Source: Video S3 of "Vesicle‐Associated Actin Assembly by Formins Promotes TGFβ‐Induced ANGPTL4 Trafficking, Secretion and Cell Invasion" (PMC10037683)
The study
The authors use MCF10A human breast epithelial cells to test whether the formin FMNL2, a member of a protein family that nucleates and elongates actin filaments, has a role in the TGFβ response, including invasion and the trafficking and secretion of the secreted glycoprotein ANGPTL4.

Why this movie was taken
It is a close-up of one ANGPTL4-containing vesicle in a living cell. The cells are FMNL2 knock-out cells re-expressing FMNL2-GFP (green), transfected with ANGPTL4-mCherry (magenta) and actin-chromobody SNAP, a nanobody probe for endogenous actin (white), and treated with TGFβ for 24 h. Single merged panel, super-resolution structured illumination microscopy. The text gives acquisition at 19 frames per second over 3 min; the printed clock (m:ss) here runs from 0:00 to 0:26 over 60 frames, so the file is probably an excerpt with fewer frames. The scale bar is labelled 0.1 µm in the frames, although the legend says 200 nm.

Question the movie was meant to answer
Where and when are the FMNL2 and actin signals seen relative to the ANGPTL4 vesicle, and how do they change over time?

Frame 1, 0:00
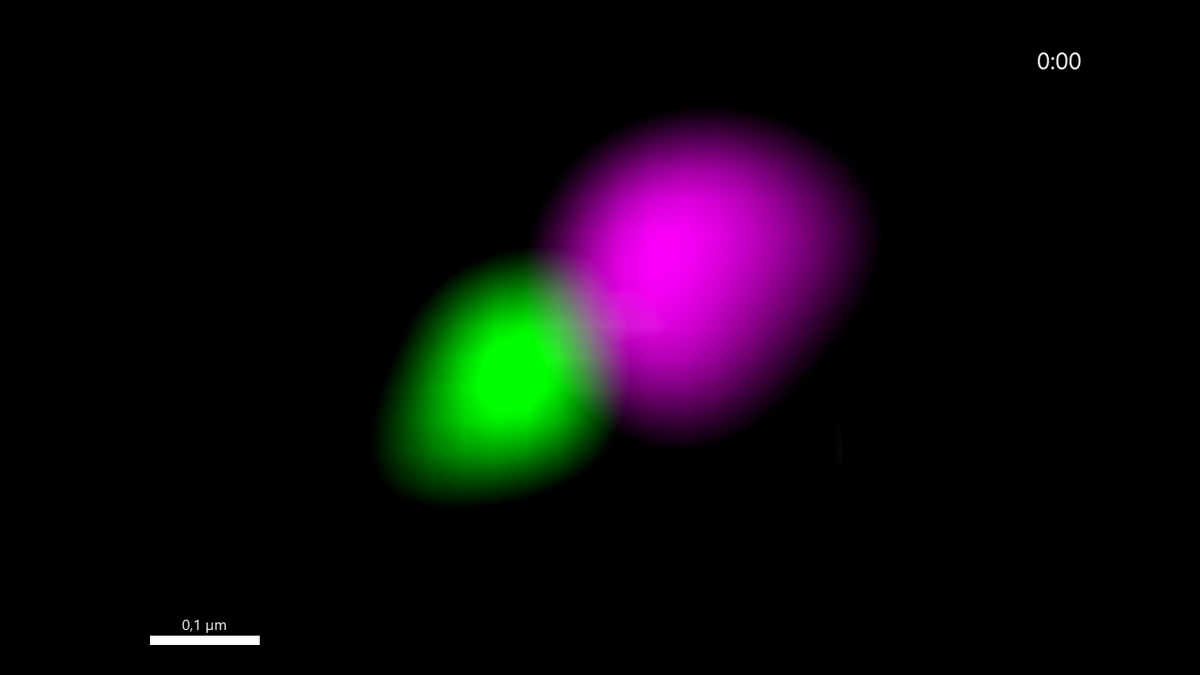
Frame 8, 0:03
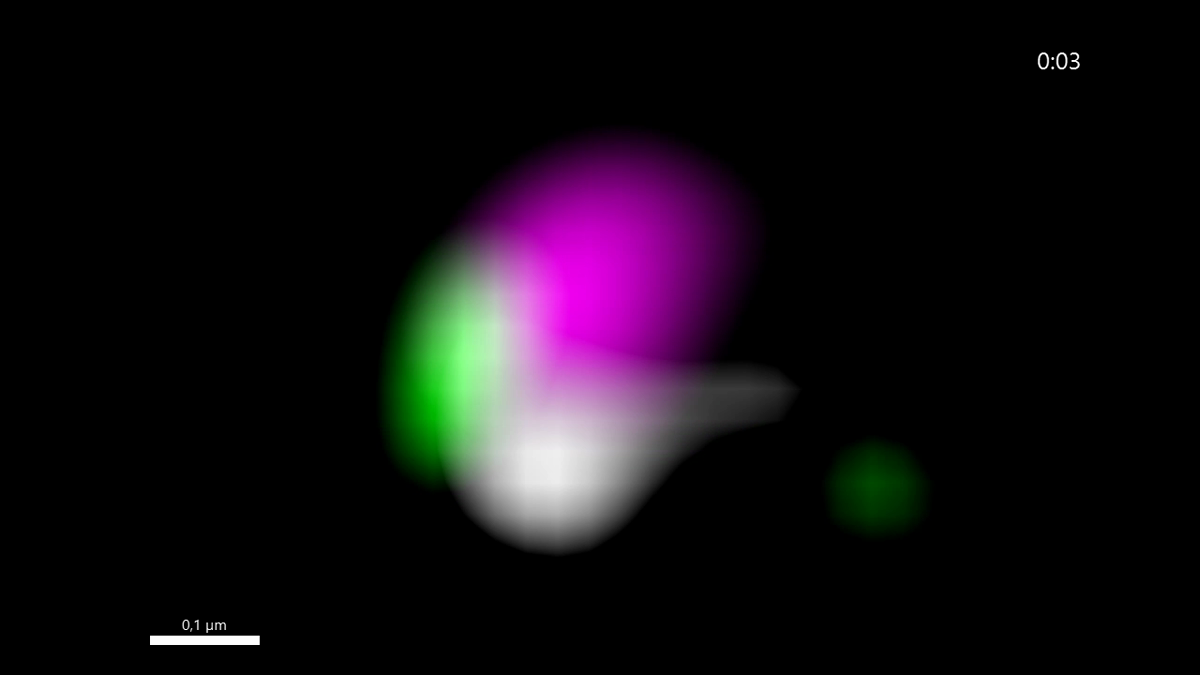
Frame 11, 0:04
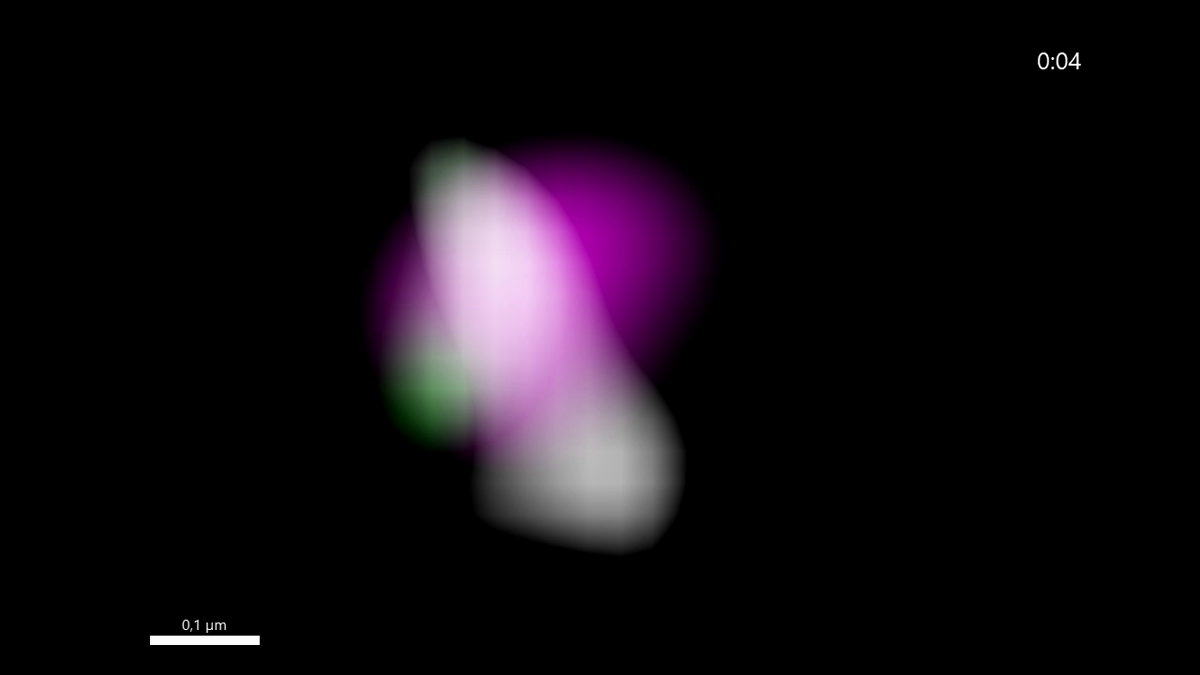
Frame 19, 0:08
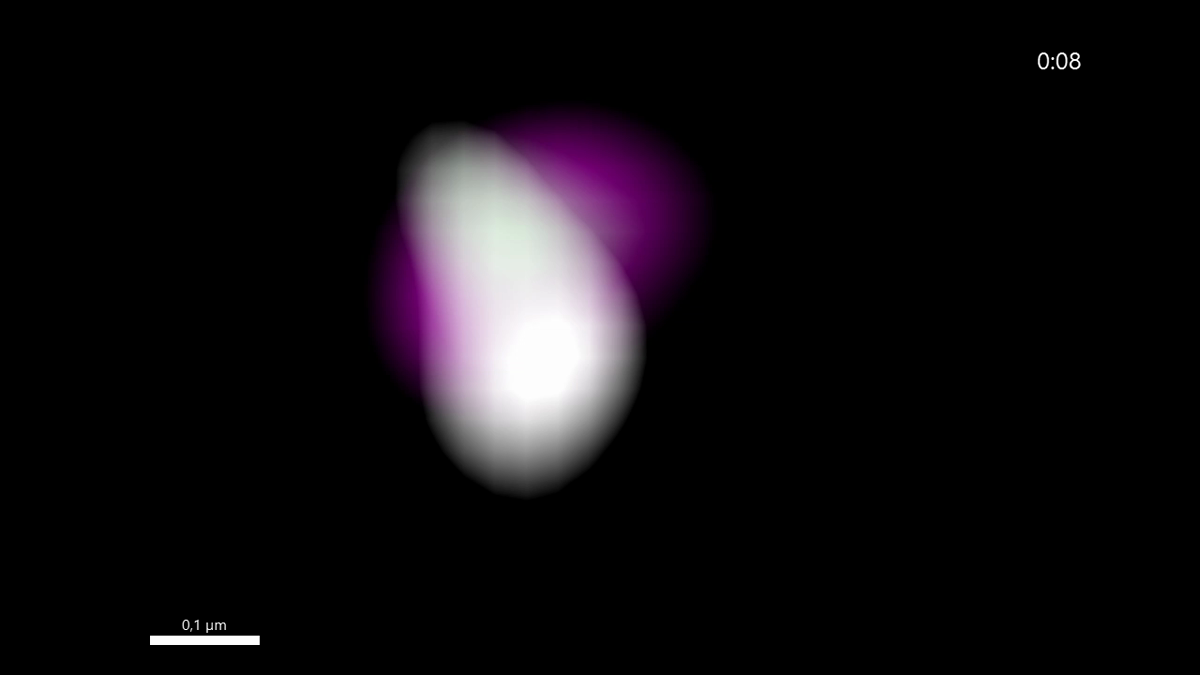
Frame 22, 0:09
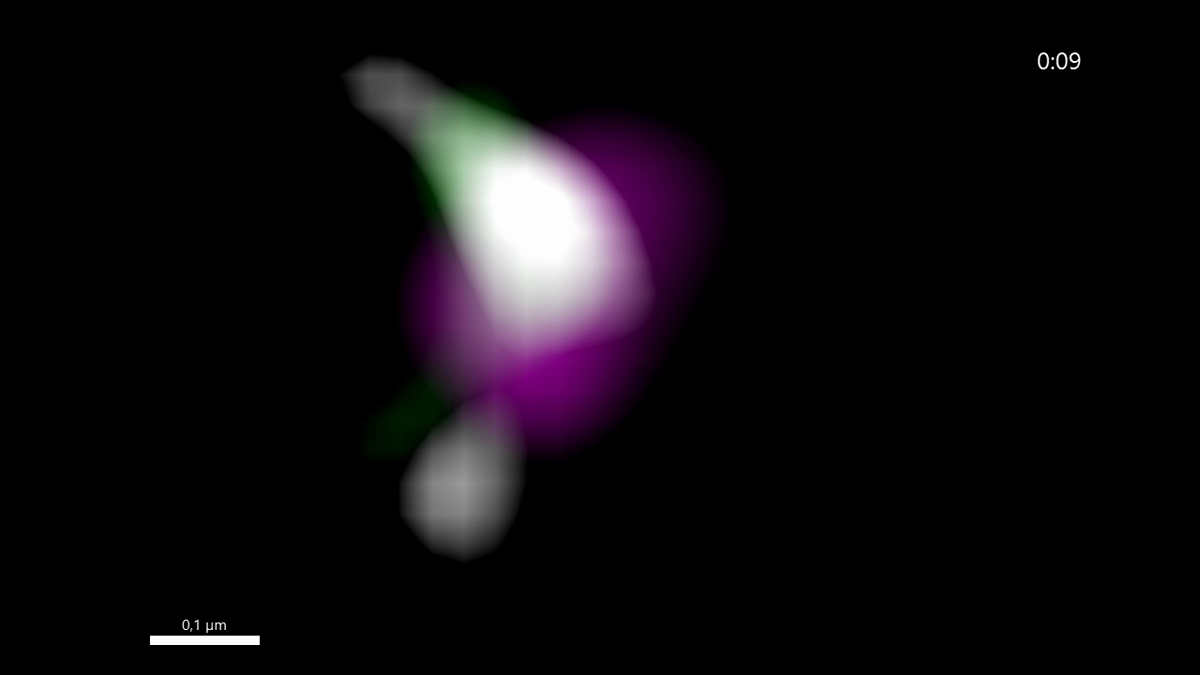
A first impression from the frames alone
FMNL2 loads, actin bursts, FMNL2 is lost: a repeating sequence that looks like delayed negative feedback. Seen: FMNL2 is strong with little actin at frames 1-6 and fades as actin becomes dense at frames 8-17. FMNL2 loads as a streak at frame 34 before the actin burst at frames 36-39. It loads heavily at the vesicle edge at frames 44-46 before the actin wedge at frame 47, when its uncovered outer margin disappears within one frame. Established: formins nucleate and elongate actin at membranes, and in other systems actin can feed back to remove its own activators. Inference: dense actin may evict FMNL2 or switch it off, giving a small excitable cycle on one cargo vesicle. This goes beyond 'FMNL2 precedes actin' because it predicts that actin causes the FMNL2 loss. Against it, the order is not fixed (around frames 21-25 and 43), and saturated actin can hide FMNL2.

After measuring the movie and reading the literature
Actin–formin cycle on a vesicle not established
On one cargo vesicle an actin-building protein appears before dense actin and later fades, cleanly in one of three episodes, and nothing in the movie tests whether actin drives it away.

The test the claim needs most, FMNL2 residence time with actin blocked, cannot be run here; nor are raw channels, other vesicles or FMNL2 controls available. What follows concerns one vesicle and three episodes.

To ask whether the formin FMNL2 builds actin that then expels it, overlapping colours had to be separated. The rendering behaves like screen blending, so FMNL2 can be bounded beneath actin unless actin is clipped to white.

In one of three episodes the sequence is clean. In frames 1-4 a strong FMNL2 patch touches the vesicle with almost no actin; over frames 7-11 actin thickens and FMNL2 falls. The frame-6 patch, unchanged under the observed actin, would read 353-365; 226, 298, 164, 71 and 28 were seen. The loss is real. But the patch shrinks from frame 2 to frame 6, before dense actin, which is awkward for actin as the cause.

The other two episodes are mixed. At frames 33-36 FMNL2 and abundant actin coexist, and later loss is certain at most in one poorly fitted frame. At frames 42-45 FMNL2 loads beside bright actin. Its striking disappearance at frame 47 is mostly concealment: 115 expected if unchanged, 100 observed, the outer margin covered. FMNL2 does fall by frame 51 and partly returns at frames 54-57 after actin collapses, the best hint of a cycle.

A fixed event rule counts FMNL2 peak, actin peak, FMNL2 loss in three of three, in favour of the reader, though clipping biases the short lags. The negative correlation in frames 1-49 exceeds chance, but not without episode one; in frames 18-60 the correlation is positive with FMNL2 leading. Change-based tests found nothing, but simulations show they had little power. Focus drift may contribute. The two other movies lack FMNL2.

The paper already says that actin assembly lasts seconds before FMNL2 dissociates and actin vanishes, and plots this in Figure 6b, where FMNL2 is highest together with actin. The nearest mechanism in print is mast-cell waves, where FMNL1 comes first and Arp2/3 later antagonises it through Cdc42; active Cdc42 and constitutively active FMNL1 waves can continue without actin waves. In vitro, mDia formins also fall off faster with more actin or force.

Verdict: FMNL2, then actin, then FMNL2 loss is real and already in the source. That it repeats is suggested, not established. That actin causes the loss is untested.

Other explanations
1. Actin-driven delayed negative feedback evicts or inactivates FMNL2 (about 12%). For: event 1 order, real loss after actin in 2 of 3 (3 of 3 by rule), negative fr 1-49 correlation, partial return after actin clears. Against: FMNL2 already shrinks at fr 3-6 with minimal actin; it loads at fr 33-36 and 42-45 beside abundant actin; the negative correlation does not survive without event 1; no perturbation.
2. FMNL2 leaves with growing filaments or along its own track (about 10%). For: a green streak extends away at fr 34 and 47-51 and separates at fr 52; FMNL2 stays at growing filopodia tips. Against: the streak may be a separate FMNL2 structure, which the overview cell has in number.
3. Focal/z motion or sampling artefact produces most changes (about 10%). For: ANGPTL4 model peak falls from 0.98 to 0.44 and recovers to 0.89; FMNL2 correlates with it overall (rho 0.35, p=0.007). Against: rho 0.04 after frame 8. Sliding-window SIM and 0.44 s file frames leave one-frame order uncertain.
4. Masking alone: excluded for event 1 (fr 7-11) and at fr 51; accounts for most of the fr 46-47 drop.

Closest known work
Nearest: PMC10037683 (source, opened): same FMNL2-actin-dissociation sequence on ANGPTL4 vesicles; no feedback or repetition.
Nearest mechanism: PMC11378572 (opened in passages): mast-cell cortical waves; FMNL1 precedes Arp2/3, which then antagonises it through active Cdc42/SHIP1; CK-666 raises FMNL1. Same: FMNL-family formin first, delayed loss, cycles. Differs: cortex, FMNL1, and active Cdc42 and CA-FMNL1 waves can continue without F-actin waves.
PMC5969902 (opened in passages): mDia1/2 fall off faster with more actin or pulling force in vitro; loss without a signalling loop.
PMC10046779 (opened in passages): same lab's FMNL2-GFP stays at growing filopodia tips, so actin assembly does not as a rule expel FMNL2.
PMC5575334 (opened in passages): FMNL2/3 at Golgi and vesicles through Cdc42; no such time course in what I read.
PMC9206115 (abstract only): F-actin-dependent RhoGAP feedback on Rho waves at the cortex.
Left as new: only an unproven hint that the sequence repeats on one vesicle with FMNL2 partly returning after actin clears.

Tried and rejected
Naive green-minus-white and additive/max blending: rejected because vesicle profiles were not smooth under actin; the screen model was. Early whole-frame sums included the clock; a check masks it. First WT/KO run failed on memory and used a wrong scale; rerun in a check. No duplicate main-movie frames (differences above 1.4). Power of the null tests was checked and is low for two of three, so they carry little weight. The event rule went towards the cycle (3 of 3) and is reported, but relies on clipped data and a poor fit at fr 41. Scale: one isolated block is 36-38 screen px, 33-35 nm by the printed bar; weak support for 0.1 µm over 200 nm; nothing rests on it.

